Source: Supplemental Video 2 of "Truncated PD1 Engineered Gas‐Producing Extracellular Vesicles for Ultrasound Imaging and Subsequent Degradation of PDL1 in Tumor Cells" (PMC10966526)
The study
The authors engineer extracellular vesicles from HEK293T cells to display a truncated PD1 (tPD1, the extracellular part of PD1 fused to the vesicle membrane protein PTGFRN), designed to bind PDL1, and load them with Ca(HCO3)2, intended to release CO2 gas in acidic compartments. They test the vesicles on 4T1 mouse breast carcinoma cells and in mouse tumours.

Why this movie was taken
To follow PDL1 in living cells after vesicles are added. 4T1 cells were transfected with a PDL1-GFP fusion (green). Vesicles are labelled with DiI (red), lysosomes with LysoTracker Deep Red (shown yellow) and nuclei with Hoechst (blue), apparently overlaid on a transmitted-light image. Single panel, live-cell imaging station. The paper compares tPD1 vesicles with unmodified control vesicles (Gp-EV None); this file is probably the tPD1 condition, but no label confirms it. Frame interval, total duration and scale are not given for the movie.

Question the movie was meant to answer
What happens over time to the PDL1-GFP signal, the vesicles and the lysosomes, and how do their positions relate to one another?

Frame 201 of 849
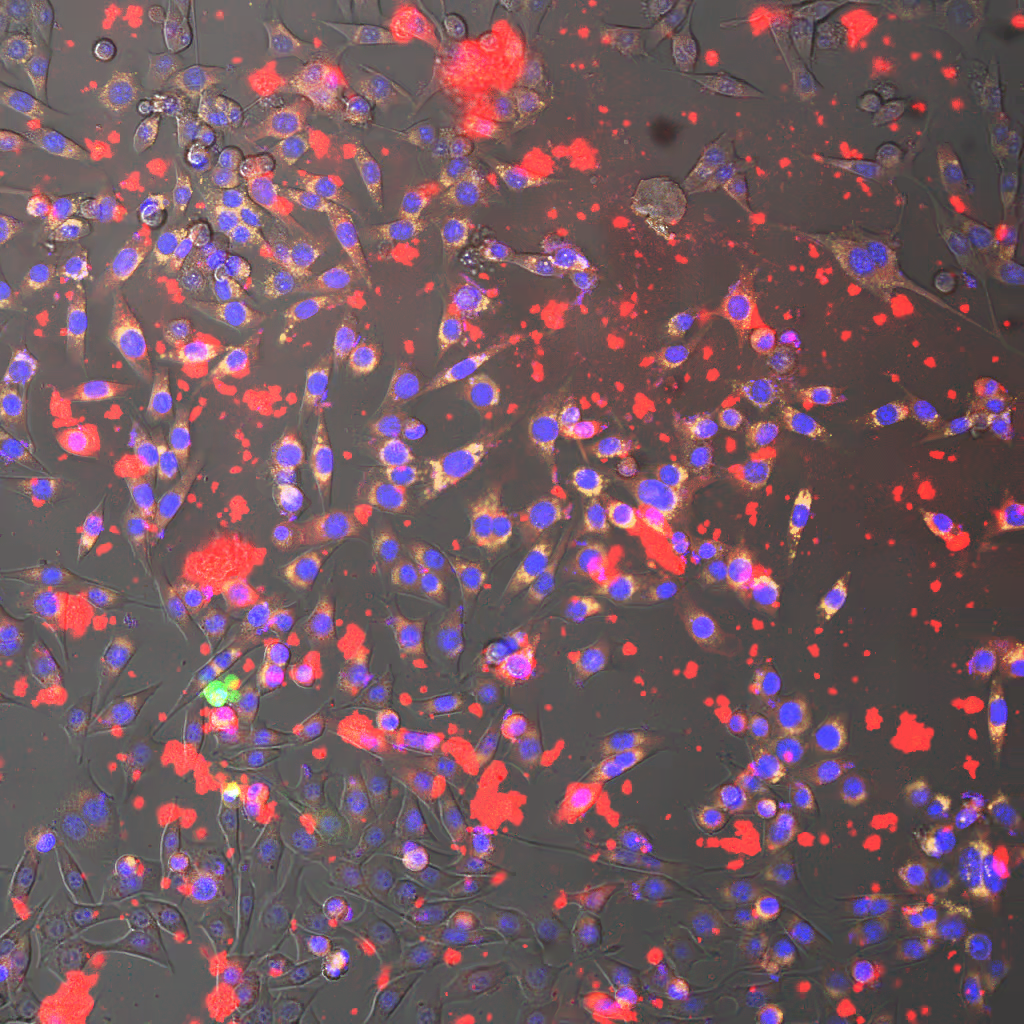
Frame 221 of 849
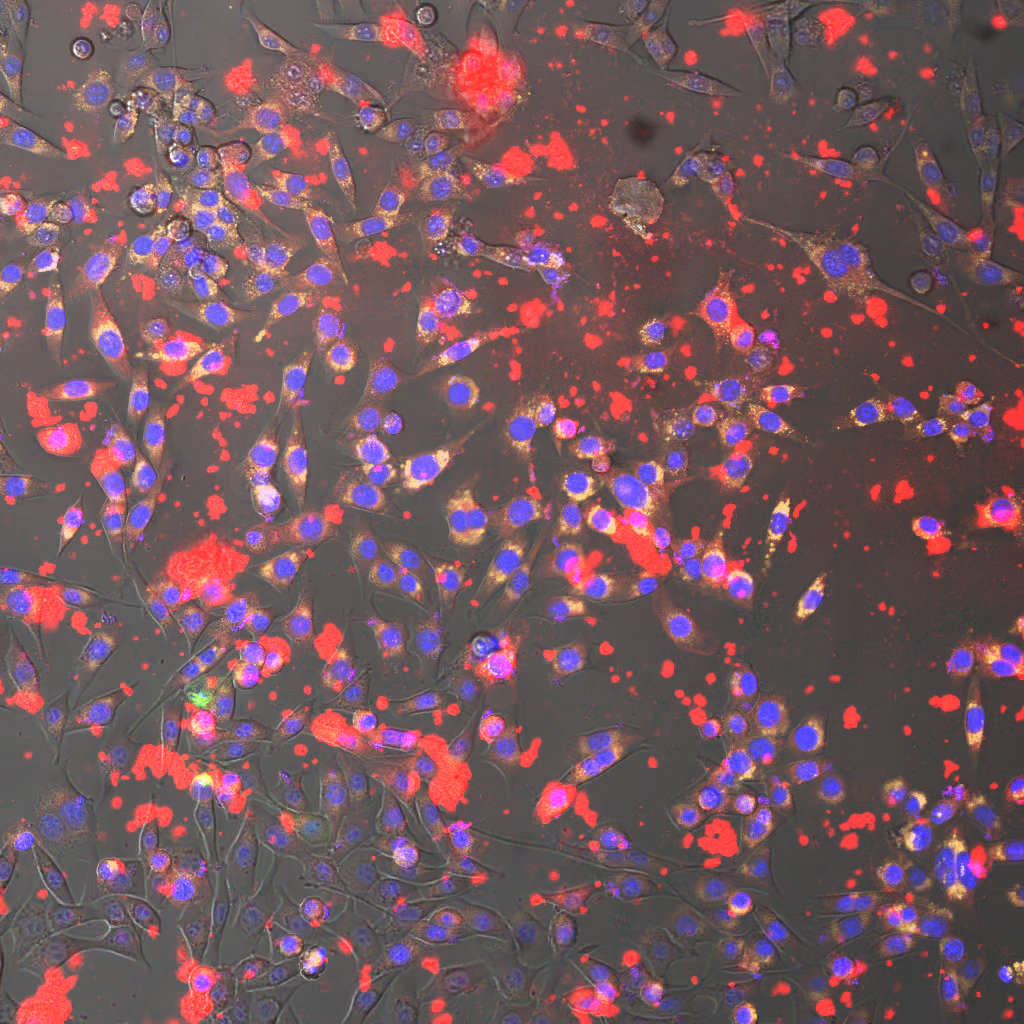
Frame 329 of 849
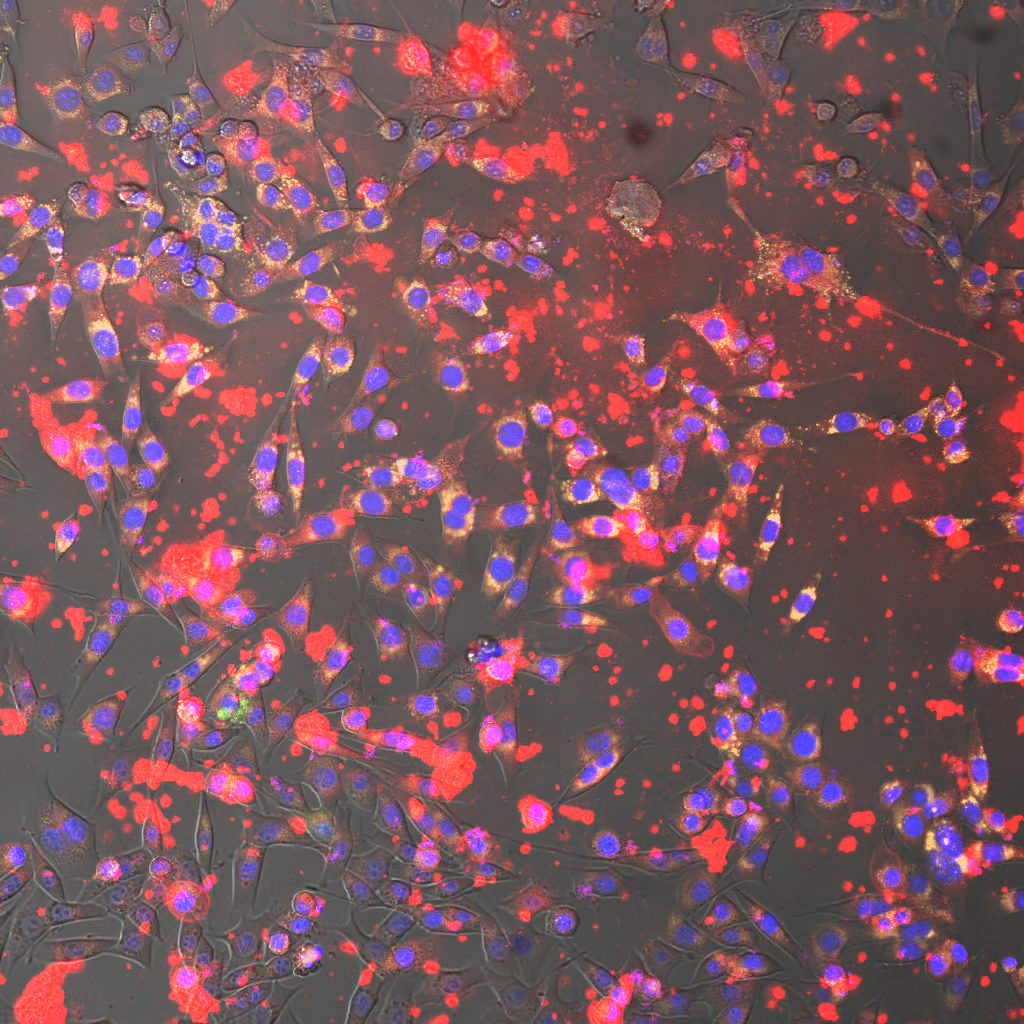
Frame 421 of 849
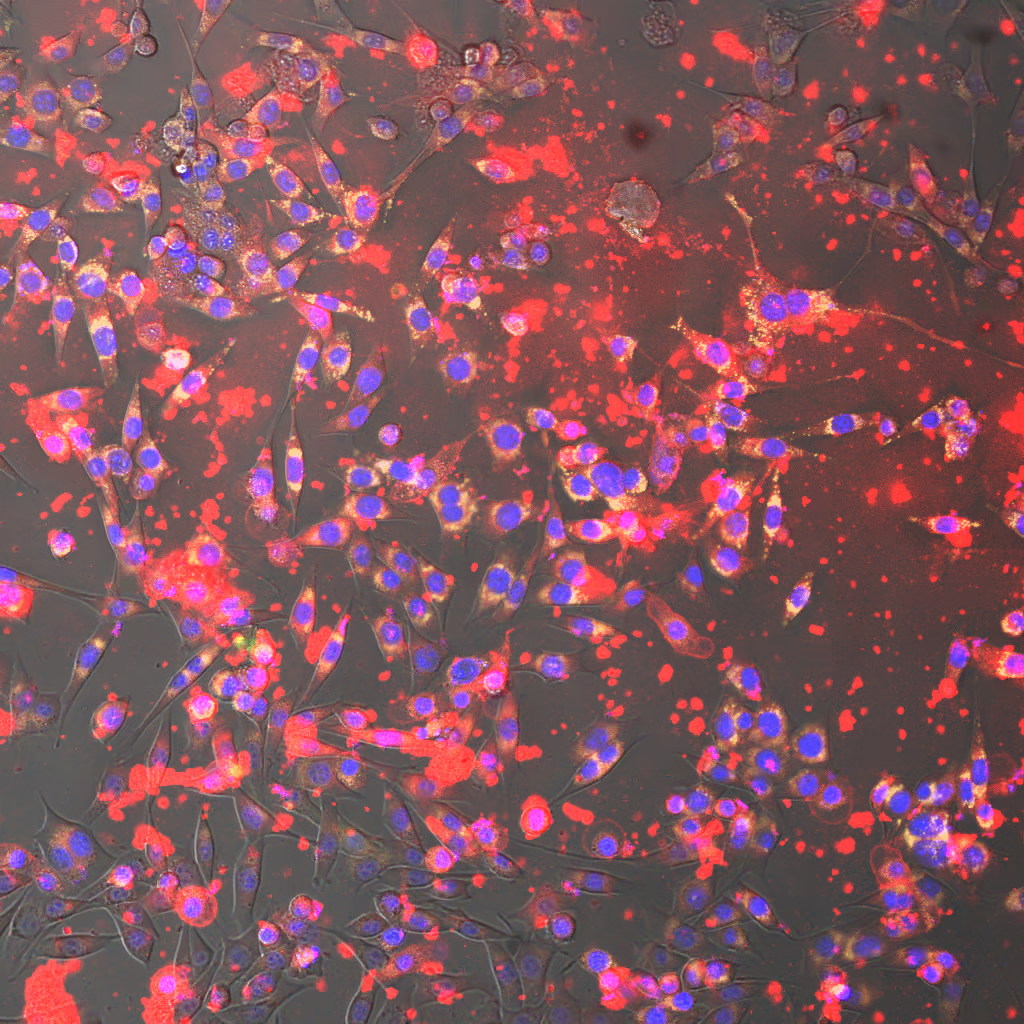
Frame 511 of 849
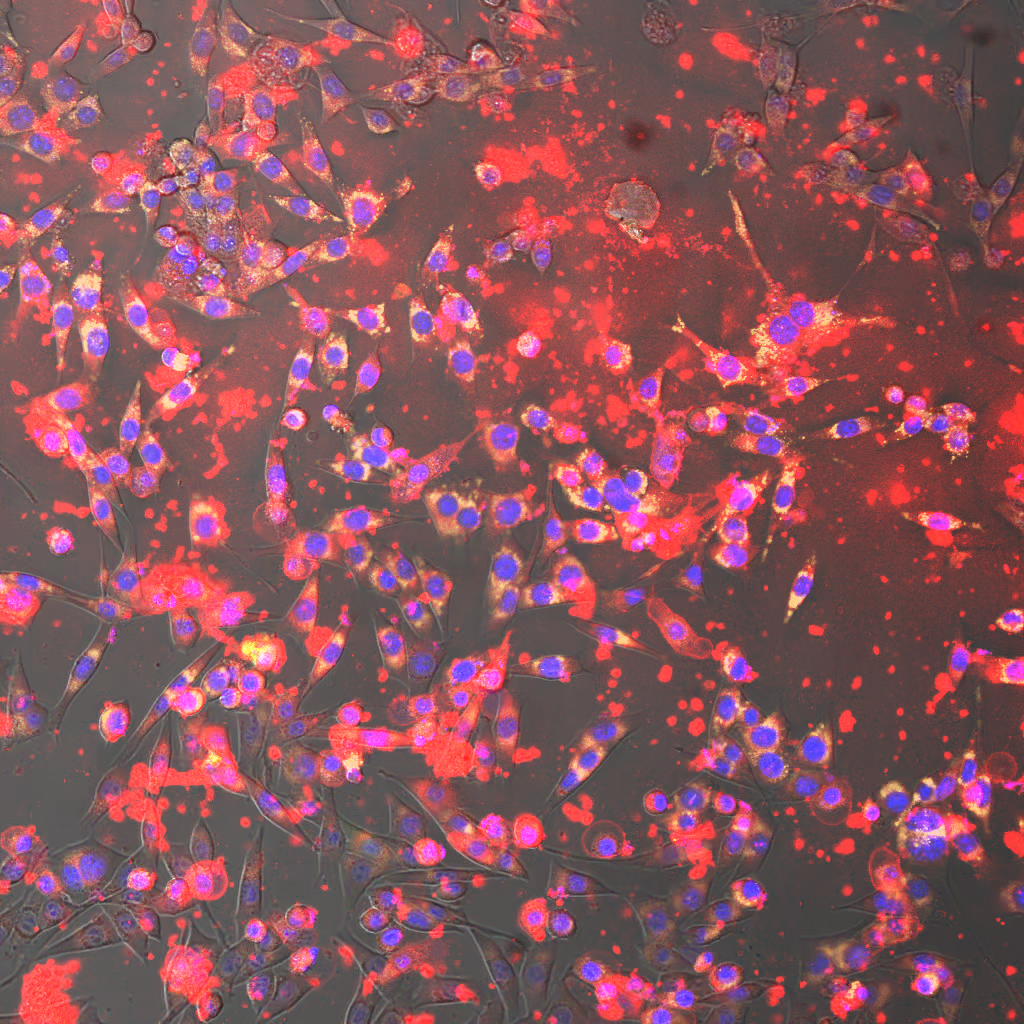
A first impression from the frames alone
A spread cell may switch from LysoTracker-rich to DiI-rich without blebbing. Seen: the cell is packed with LysoTracker puncta until about 201-221. By 243-267 the puncta look scattered and sparser and the nucleus looks speckled. By about 340-509 a flat DiI-rich cell with little punctate LysoTracker occupies the same place. Established: LysoTracker loss can mean loss of acidity, lysosome rupture, exocytosis or dilution. Inference: this is a candidate for a lysosomal response confined to single cells, which the near-constant culture-wide LysoTracker area would hide. Identity tracking among close neighbours is uncertain, and mitosis, flattening or a DiI-bearing neighbour moving in could mimic it.

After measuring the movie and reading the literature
One cell loses lysosome dye, probably dies
One flat tumour cell abruptly loses its acid-lysosome dye, then its nucleus shrinks and it slowly fills with the red vesicle dye; this looks more like a cell dying in place than a living cell switching to vesicle uptake, but no death marker was imaged.

What is seen in one cell is real. Each raw image lasts ten frames. A spread cell near x=422, y=470 carries large LysoTracker clusters either side of its nucleus until frame 239; one raw image later they have broken into sparse dots. Bright pixels in one lobe fall from 0.29 at 239 to 0.15 at 249, 0.08 at 259 and 0.01 at 309. A neighbour and the whole field hardly change across that step, which argues against bleaching, scaling or global focus. The reader's timing is slightly early: the step is at 239-249.

A bright neighbour then covers the nucleus from about 309 to 459 and defeats tracking. The lobe and tail stay visible, and a nucleus re-emerges at the same place. The step itself occurs before the overlap, so it is not a swap of cells.

No membrane-integrity dye, galectin-3 or pH probe was imaged, so death and lysosome rupture are inferences. I think a non-blebbing, probably lytic death is the best account (about 65%). The nucleus shrinks from 533 px to 232 at 719, the outline stays attached, late nuclear steps are small, and DiI rises from 42 to 99 only after LysoTracker is lost, ending as an even fill. Against it, nuclear area was already falling before the step, no arrest was measured at the step, and the neighbour also gains DiI and later loses LysoTracker. A living response stays possible (about 15%).

The abrupt step was found in 1 of 3 flat cells followed here and 0 of 2 in the control movie. The late even DiI fill was seen in 3 of 3 and 2 of 2 of these hand-picked cells, so the fill does not need tPD1. Gas bursting is not excluded, but little DiI was visible beforehand, and some DiI-rich neighbours kept LysoTracker.

The paper uses the video only for PDL1-GFP and reports unchanged bulk viability. Rapid LysoTracker loss on lysosome damage, its link to necrosis, and DiI transfer and retention in dead cells are known. What remains is the order of events in one cell.

A side finding may matter more: the control movie contains rod-shaped, bacteria-like bodies, clearest from about 259 to 359 (texture 4.9 to 10.1). None were seen in main-movie crops. Their identity rests on shape alone, but this culture is not a clean baseline for cell health.

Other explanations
1. A living cell loses acidity or empties lysosomes and gains DiI as its neighbours do: about 15%. For: no arrest at the step; the neighbour's DiI also rises. Against: nuclear area falls 56% and late movement is small.
2. Gas or vesicle load bursts the lysosomes and triggers the death: about 8%. For: dark vacuole-like spaces at the former LysoTracker clusters. Against: little DiI resolved in the cell beforehand; some DiI-rich neighbours keep LysoTracker. Dim uptake cannot be excluded.
3. Two different cells: about 5%. For: an overlapping neighbour at 309-459 fooled the tracker. Against: lobe and tail persist, and the nucleus re-emerges in place. This rival cannot explain the step itself at 239-249, when the nucleus is uncovered.
4. Mitosis: about 2%. Single oval nucleus, no rounding or division seen.
5. Focus, bleaching, saturation or compression: about 3%. Neighbours in the same images are unchanged; a focus change local to this cell is not excluded.
6. Other: about 2%. Phototoxicity or culture stress as the trigger was not tested and is compatible with the best explanation.

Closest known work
Nearest opened: PMC10459729 (passages). Same: LysoTracker signal is lost within minutes when lysosomes are permeabilised, since the dye stains only intact acidic lysosomes. Differs: LLOMe, melanoma cells and fibroblasts, no DiI vesicles.
PMC4043491 (passages opened). Same: LysoTracker loss tied to lysosome rupture and necrotic death. Differs: macrophages, flow cytometry, LLOMe or alum.
PMC10353338 (passages opened). Same: DiI transfers between cells and is retained in dead-cell membranes. Differs: labelled tumour cells in zebrafish; it does not test vesicle dye entering a dying cell.
PMC5699187 (search result only): lipophilic dyes confound vesicle uptake.
PMC13655353 (search result only): calcium carbonate particles described as lysosome-bursting.
Left as new: only the order, LysoTracker loss then DiI gain, in 1 cell given gas-producing vesicles.

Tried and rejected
Automatic nuclear tracking across 309-459 failed because a neighbour overlaps; ring values for 329-509 describe the neighbour at least partly and were not used. Image-to-image texture correlation as a test of frozen organelles was uninformative (0.4-0.95 in the cell, similar in the neighbour). Nuclear step size showed no arrest at the event, and the neighbour comparison may contain nucleus swaps. A check crashed. The 'upper' box in Video 1 missed the cell, so its fill is by eye only. Culture-wide counting of abrupt LysoTracker losses was not done, so no frequency is claimed. Rods: background texture in Video 1 rose from 4.9 at 109-209 to 10.1 at 359, then fell to about 6; the main movie gave 2-3.3 with two invalid values, and contrast differs between the movies. Rods are visible in Video 1 and none were seen in the main-movie crops.

